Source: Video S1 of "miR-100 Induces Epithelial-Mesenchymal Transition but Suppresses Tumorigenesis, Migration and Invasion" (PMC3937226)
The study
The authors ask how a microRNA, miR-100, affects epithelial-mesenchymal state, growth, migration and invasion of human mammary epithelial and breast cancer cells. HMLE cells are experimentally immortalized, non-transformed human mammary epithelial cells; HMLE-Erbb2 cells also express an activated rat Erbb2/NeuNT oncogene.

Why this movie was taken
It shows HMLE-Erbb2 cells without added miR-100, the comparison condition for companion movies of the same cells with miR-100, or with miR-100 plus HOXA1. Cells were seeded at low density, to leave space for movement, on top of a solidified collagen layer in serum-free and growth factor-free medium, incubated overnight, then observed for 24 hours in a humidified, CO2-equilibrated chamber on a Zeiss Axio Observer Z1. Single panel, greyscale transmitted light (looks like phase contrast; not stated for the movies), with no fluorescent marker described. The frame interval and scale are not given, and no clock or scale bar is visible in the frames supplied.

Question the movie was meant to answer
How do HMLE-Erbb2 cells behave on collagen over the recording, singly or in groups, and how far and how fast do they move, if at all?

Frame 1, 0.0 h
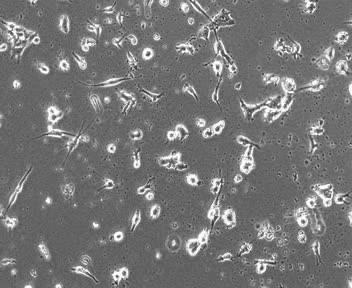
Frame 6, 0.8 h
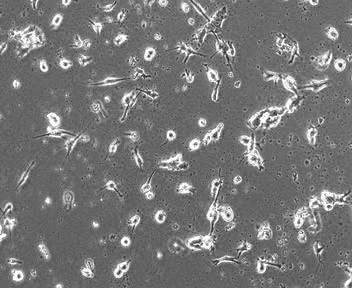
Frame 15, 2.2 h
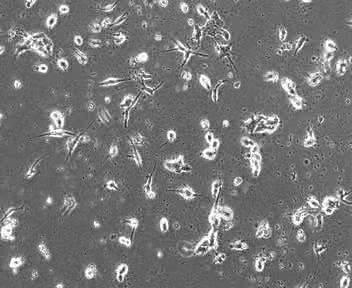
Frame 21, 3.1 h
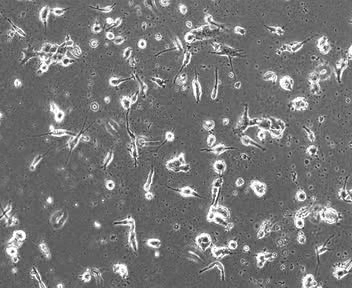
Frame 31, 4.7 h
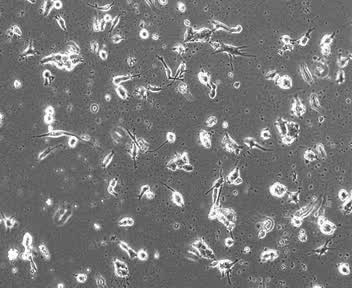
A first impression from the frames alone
Isolated cells stay outside the focal plane all day yet keep changing shape, beside sharp fixed particles. Frames show: the lower-left body appears as blurred stripes or blurred rings in nearly every image, shifts back and forth by about a cell length, and stays near a bright particle that remains sharp. The lower-centre body also alternates between a ringed, rounded form and blurred, elongated stripes (for example elongated at 15.6 h, rounded before). Established knowledge: in transmitted light, a cell above or below focus gives fringes that follow its outline. Inference: these are probably live cells that were already off plane at the start and cycle between round and elongated, perhaps within the collagen. The summary gave an uneven gel surface equal weight. A sharp neighbouring particle makes a broad slope less likely locally, unless that particle lies at another depth. A small pit, or a cell standing above the gel, remains possible.

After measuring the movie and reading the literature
Live cells move at a second depth
In this day-long movie of breast epithelial cells laid on collagen, three followed cells stay or move out of focus while they keep rounding up and stretching, and sharply focused cells or particles overlap all three, so they lie at another depth, probably but not provably inside the gel.

What cannot be settled comes first: these files have no z-stack, collagen signal or scale, so whether the blurred cells lie below or above the focused layer, and whether they touch collagen, is inference. Within that limit the observation is right.

The file repeats each picture five times, leaving 31 images about 47 minutes apart. The lower-left body is fringed in all 31 and never sharp. It creeps smoothly over 25-30 pixels and alternates ring and stripes. The lower-centre body does the same; its fringes stay visible even when a sharp group partly covers it. Fixed particles keep their width, so the focus did not wander.

An upper-left cell, missed by the first reader, adds most. It begins close to focus, becomes striped, is overlapped by a sharp cluster, emerges as a ring, widens to a faint oval and ends behind a fixed particle. In all three of three followed cells, shapes alternate and a sharp object overlaps the ring while both images persist. Rings grow in two of three; only one of three is seen leaving near-focus, and none returns. The three were chosen by eye, so these counts are not rates.

Separate depth is thus shown. Being in the gel is favoured because cells were seeded on top, have nothing visible to stand on, and elongate and move like anchored cells. Against it, background texture is lower around the lower-left cell, as a local dip or compression might give, though not around the lower-centre cell. A huge faint ring late in the movie shows that some rings may be something else.

Companion movies help only partly. With miR-100 plus HOXA1, ringed cells are common and two of two followed are overlapped by sharp objects, but both stay mostly round, so the shape cycling did not repeat. With miR-100 alone no clear ringed cell appears in 19 of 31 images viewed, yet there are dark blurred spread cells that change focus. With one field each, different focus, and more rings in rescue than control, against the order of the Matrigel counts, I claim no treatment effect.

The paper describes cells on top of collagen and a planar speed; the passages and figures checked do not mention off-plane cells. Rings that grow with defocus are documented for cells in collagen, and cancer cells seeded on collagen are known to enter it. This is an ordinary phenomenon in another cell line. Its use is a caution: planar tracks may mix surface cells with deeper ones and miss vertical movement.

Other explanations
1. Open pit or uneven gel surface: about 0.18. For: lower texture around LL. Against: texture near LC is equal or higher, sharp particle beside LL, sharp objects crossing 3 of 3 cells and staying sharp.
2. Cells above the layer, on unseen debris or loosely floating: about 0.08. For: the large faint ring in S1 may be such an object. Against: slow smooth tracks, elongation, no support seen.
3. Different cells passing through: under 0.05 for LL; about 0.08 for LC, since fringes stay visible beside the covering group at u3-u7; about 0.1 for UL across u3-u7, where it touches a cluster.
4. Focus drift or compression: under 0.03; fixed particles keep their width, though u2 is visibly damaged by compression.
5. Already embedded at the start rather than entering during filming: cannot be excluded for LC and is possible for LL; unlikely for UL.

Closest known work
Nearest: PMC3137636 (opened): unlabelled cancer cells in 3D collagen under phase contrast; same growing off-focus rings; differs by z-stacks.
PMC3738636 (opened): lung cancer cells seeded on collagen protrude into it within 2 h; round/elongated shape depends on integrin a2b1 and EGFR; different cell.
PMC1762019 (opened): tumour cells placed on collagen invade downward, side-view time-lapse, lipid agonists.
PMC2791776 (opened): invasion from a monolayer between two collagen layers over days.
PMC11327030 (opened): round versus elongated MDA-MB-231 with collagen density.
PMC5430666 (abstract opening only): ErbB2 mammary cells made invasive by p130Cas.
Left as new: only that HMLE-Erbb2 cells in this published 'on top of collagen' assay include such off-plane cells, one seen leaving focus.

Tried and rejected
Global registration: shifts of 1.5 px or less. First ring detector hit textured S2 colonies and was replaced, still with misses and false hits, so no treatment test was made. Automatic circular radius locked onto inner structure and was not used. Several ellipse fits (LL u11, u12, u15, u17-19; several LC) failed and were excluded; aspect ratios not used, shapes are by eye. Depth in micrometres not estimated. Cycling did not repeat in the two S3 cells followed.

